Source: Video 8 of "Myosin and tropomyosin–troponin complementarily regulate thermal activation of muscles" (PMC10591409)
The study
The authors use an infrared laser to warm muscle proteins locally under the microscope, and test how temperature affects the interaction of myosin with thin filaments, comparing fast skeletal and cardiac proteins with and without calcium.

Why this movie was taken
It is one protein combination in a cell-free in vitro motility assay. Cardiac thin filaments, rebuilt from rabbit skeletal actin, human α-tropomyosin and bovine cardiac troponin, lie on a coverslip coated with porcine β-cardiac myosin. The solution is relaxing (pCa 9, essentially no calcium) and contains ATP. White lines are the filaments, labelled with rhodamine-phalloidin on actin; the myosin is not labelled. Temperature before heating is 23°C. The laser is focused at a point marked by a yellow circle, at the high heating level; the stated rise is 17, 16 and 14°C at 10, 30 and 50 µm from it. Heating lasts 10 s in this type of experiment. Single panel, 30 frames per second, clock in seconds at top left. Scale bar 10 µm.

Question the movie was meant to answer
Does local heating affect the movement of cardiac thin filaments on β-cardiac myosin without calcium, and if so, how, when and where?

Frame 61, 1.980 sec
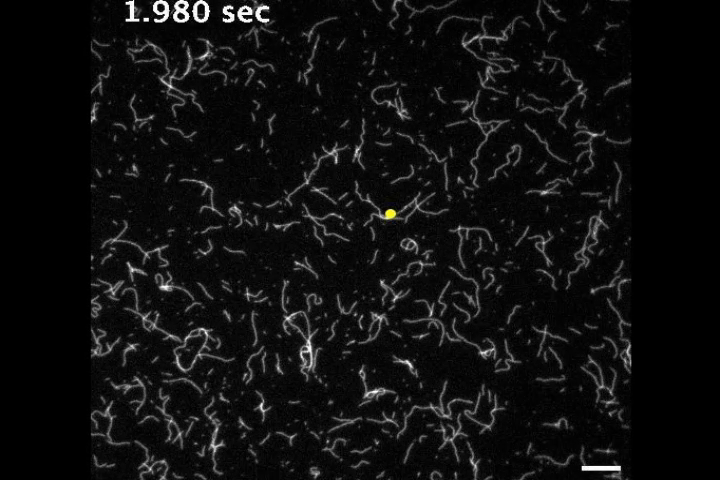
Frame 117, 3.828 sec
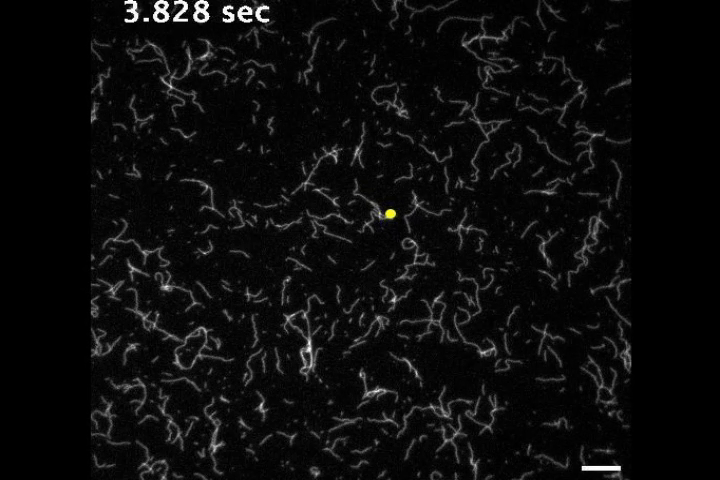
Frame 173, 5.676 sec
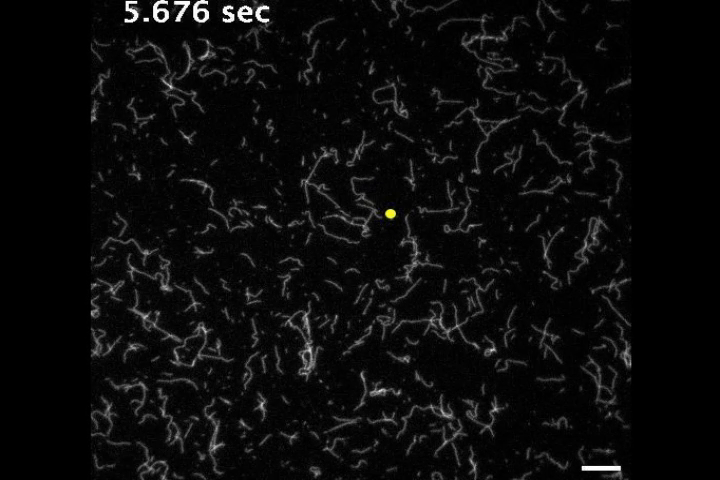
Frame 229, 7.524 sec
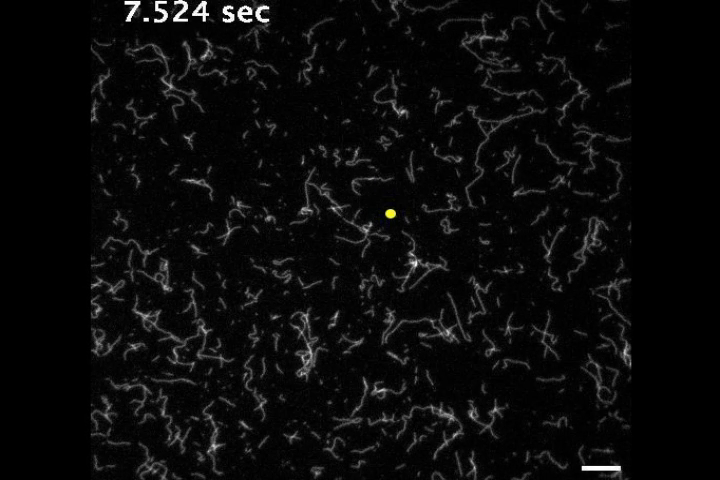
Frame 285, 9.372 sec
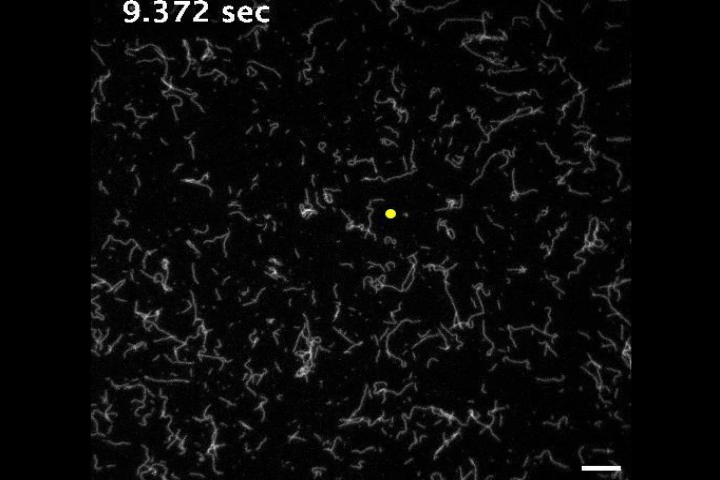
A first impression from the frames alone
Activation and inactivation are asymmetric: recruitment takes seconds, stopping takes about 0.1 s. Seen: most of the label's dimming and recovery occurs within a frame or two at each heating edge. After onset, displacements appear only by about 0.6 s and recruitment continues for seconds. After offset, sustained sliding ends within about 0.1 s while the label goes on brightening slowly for about a second. Inference: the filament state does not simply track temperature. Opening without calcium may be a rare cooperative nucleation event that needs high temperature, while a small early temperature drop is enough for tropomyosin-troponin to close. The opposite hysteresis, with bound heads holding the gate open, would be expected if strong binding dominated. Slow sliding is also harder to detect early than fast sliding is to see ending, which could exaggerate the asymmetry.

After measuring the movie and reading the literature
Heated heart filaments start late, stop at once
In one movie of calcium-free heart thin filaments on heart myosin, most tracked filaments began to slide later than the estimated warming predicts, spread over several seconds, while 26 of 32 moving ones near the heat nearly stopped within about a tenth of a second of switching it off, when they had already cooled to the temperature at which they barely move.

First, what is missing. No movie shows bare actin on this myosin, cooling is too fast to compare speeds at matched temperature, and temperature is my bleach-corrected reading of the filament label. One check also went against my first draft, and I have narrowed it.

Cardiac thin filaments without calcium lie still on β-cardiac myosin at 23°C, slide when the laser warms them and halt when it goes off. The first reader saw that starting takes seconds and stopping about a tenth of a second, and proposed rare cooperative opening with closing on a slight cooling.

The timing difference is real in this movie. Short filaments present before heating took a median 1.3, 1.7 and 3.2 s, from the inner to the outer ring, to shift 0.3 µm, with starts spread over seconds inside a ring. The earliest directed motion is at 0.2-0.3 s, sooner than reported. At offset, 26 of 32 moving filaments within 45 µm fell below a quarter of their speed and 29 below 0.5 µm/s; frame by frame the drop takes one to three frames. V7, with the same myosin, repeats both parts. Drift and repeated frames are excluded.

The stop needs no new idea. By 0.1 s the label shows 55-65% of the cooling done, about 40 to 29-30°C, and the paper's half-mobile temperature for this pair is 30.3°C. The drop is not small. Bare actin would still slide at these temperatures, so regulatory closing is the likely reason, by inference.

The start is less settled. From each filament's distance, the label time course and the paper's speed table, 105 of 123 scorable filaments were still waiting more than 0.5 s beyond prediction. But a plateau 3°C cooler than stated cuts those beyond twice the prediction from 104 of 124 to 72 of 113, and in V7 to 15 of 35. The relative delay is also two- to five-fold in V2 and V3 and larger in V6, on skeletal myosin, so it cannot be assigned to β-cardiac myosin, though fast filaments are lost by my tracker there. Early temperature error, tethered filaments and chance cooperative opening all remain. The stagger within a ring favours the last two.

The paper measures only after 1 s and pools movement over the whole heating, so it does not report the wait. Single-molecule work already shows chancy activation needing two heads and sudden collapse. What remains new is the spread of start times after a calcium-free heat step, cause untested. Two close papers could not be opened. Bare actin and a slow cooling ramp would decide it.

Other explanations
1. Cooperative opening of the thin filament (few heads must bind first), about 25%. For: staggered starts in one ring; 72 of 113 exceed twice the prediction even with a plateau 3°C cooler. Against: similar relative delay on both myosins; the 'small early temperature drop closes it' half is contradicted, since about 10°C has gone by 0.1 s.
2. Mechanical tethers (rigor-like or damaged heads, snags, crossings), about 35%. For: staggered starts, pulling and shredding of tangles, some filaments move then stick. Against: no significant dependence on filament area (rho 0.30, -0.12, -0.24). No bare-actin control.
3. Slow warming alone, about 25%. For: label only 72-82% complete at 0.5-1.7 s; speed steep in temperature; V7 delay mostly disappears with a 3°C lower plateau. Against: stagger within a ring; 45-90 µm filaments start up to 8 s late.
4. Tracking bias: short filaments only, tracks censored at collisions, fast filaments lost in skeletal-myosin movies (this probably inflates V2, V3 and V6 ratios). Contributes; size unknown. Plain difficulty of seeing slow sliding is already in the prediction, which uses the same 0.3 µm threshold.
5. Slow release of full-length β-cardiac myosin from an inactive state, about 5-10%. Untested; relative delay on skeletal HMM counts against it.
6. Bound heads holding filaments open on cooling: not seen in the main movie beyond a few frames. Residual sliding in V2 and V6 (0.5 and 1.6 µm/s medians) fits their lower thresholds.

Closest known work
Nearest opened: PMC4303648 (passages): single-molecule imaging of regulated thin filaments; activation is stochastic, needs two myosin heads, and active regions collapse suddenly. Same: slow chancy on, abrupt off. Different: S1 and calcium at low ATP, no heat, no sliding. What is left as new: the spread of start times after a heat step without calcium, and that is not shown to be cooperative. PMC8476120 (passages): concerted myosin release on submaximal calcium; differs likewise. PMC10591409 (source, opened): steady-state curves only. PMC7179743 (review, passages): reversible heat activation; no asymmetry in what I saw. PMC6572001 (Ishii 2019) and PMC10630095 (commentary) could not be opened, so start lag may be described there.

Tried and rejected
Withdrawn on checking: that the wait is set by β-cardiac myosin. The same cardiac filaments start sooner on skeletal myosin (median 0.56 against 3.2 s at 45-90 µm), but they also slide far faster, and against Table S1 speeds their relative delay is no smaller. Frame duplication and drift: excluded. Whole-frame brightness as thermometer: replaced by ridge brightness. Root-mean-square speed: first look only, wobble leaves a residual. V5 tracking near focus: failed. Rising against falling limb at matched temperature: not testable, 31-38°C is crossed in about two frames. Threefold speed rise on the plateau as pure recruitment: rejected, new fragments swell the sample.

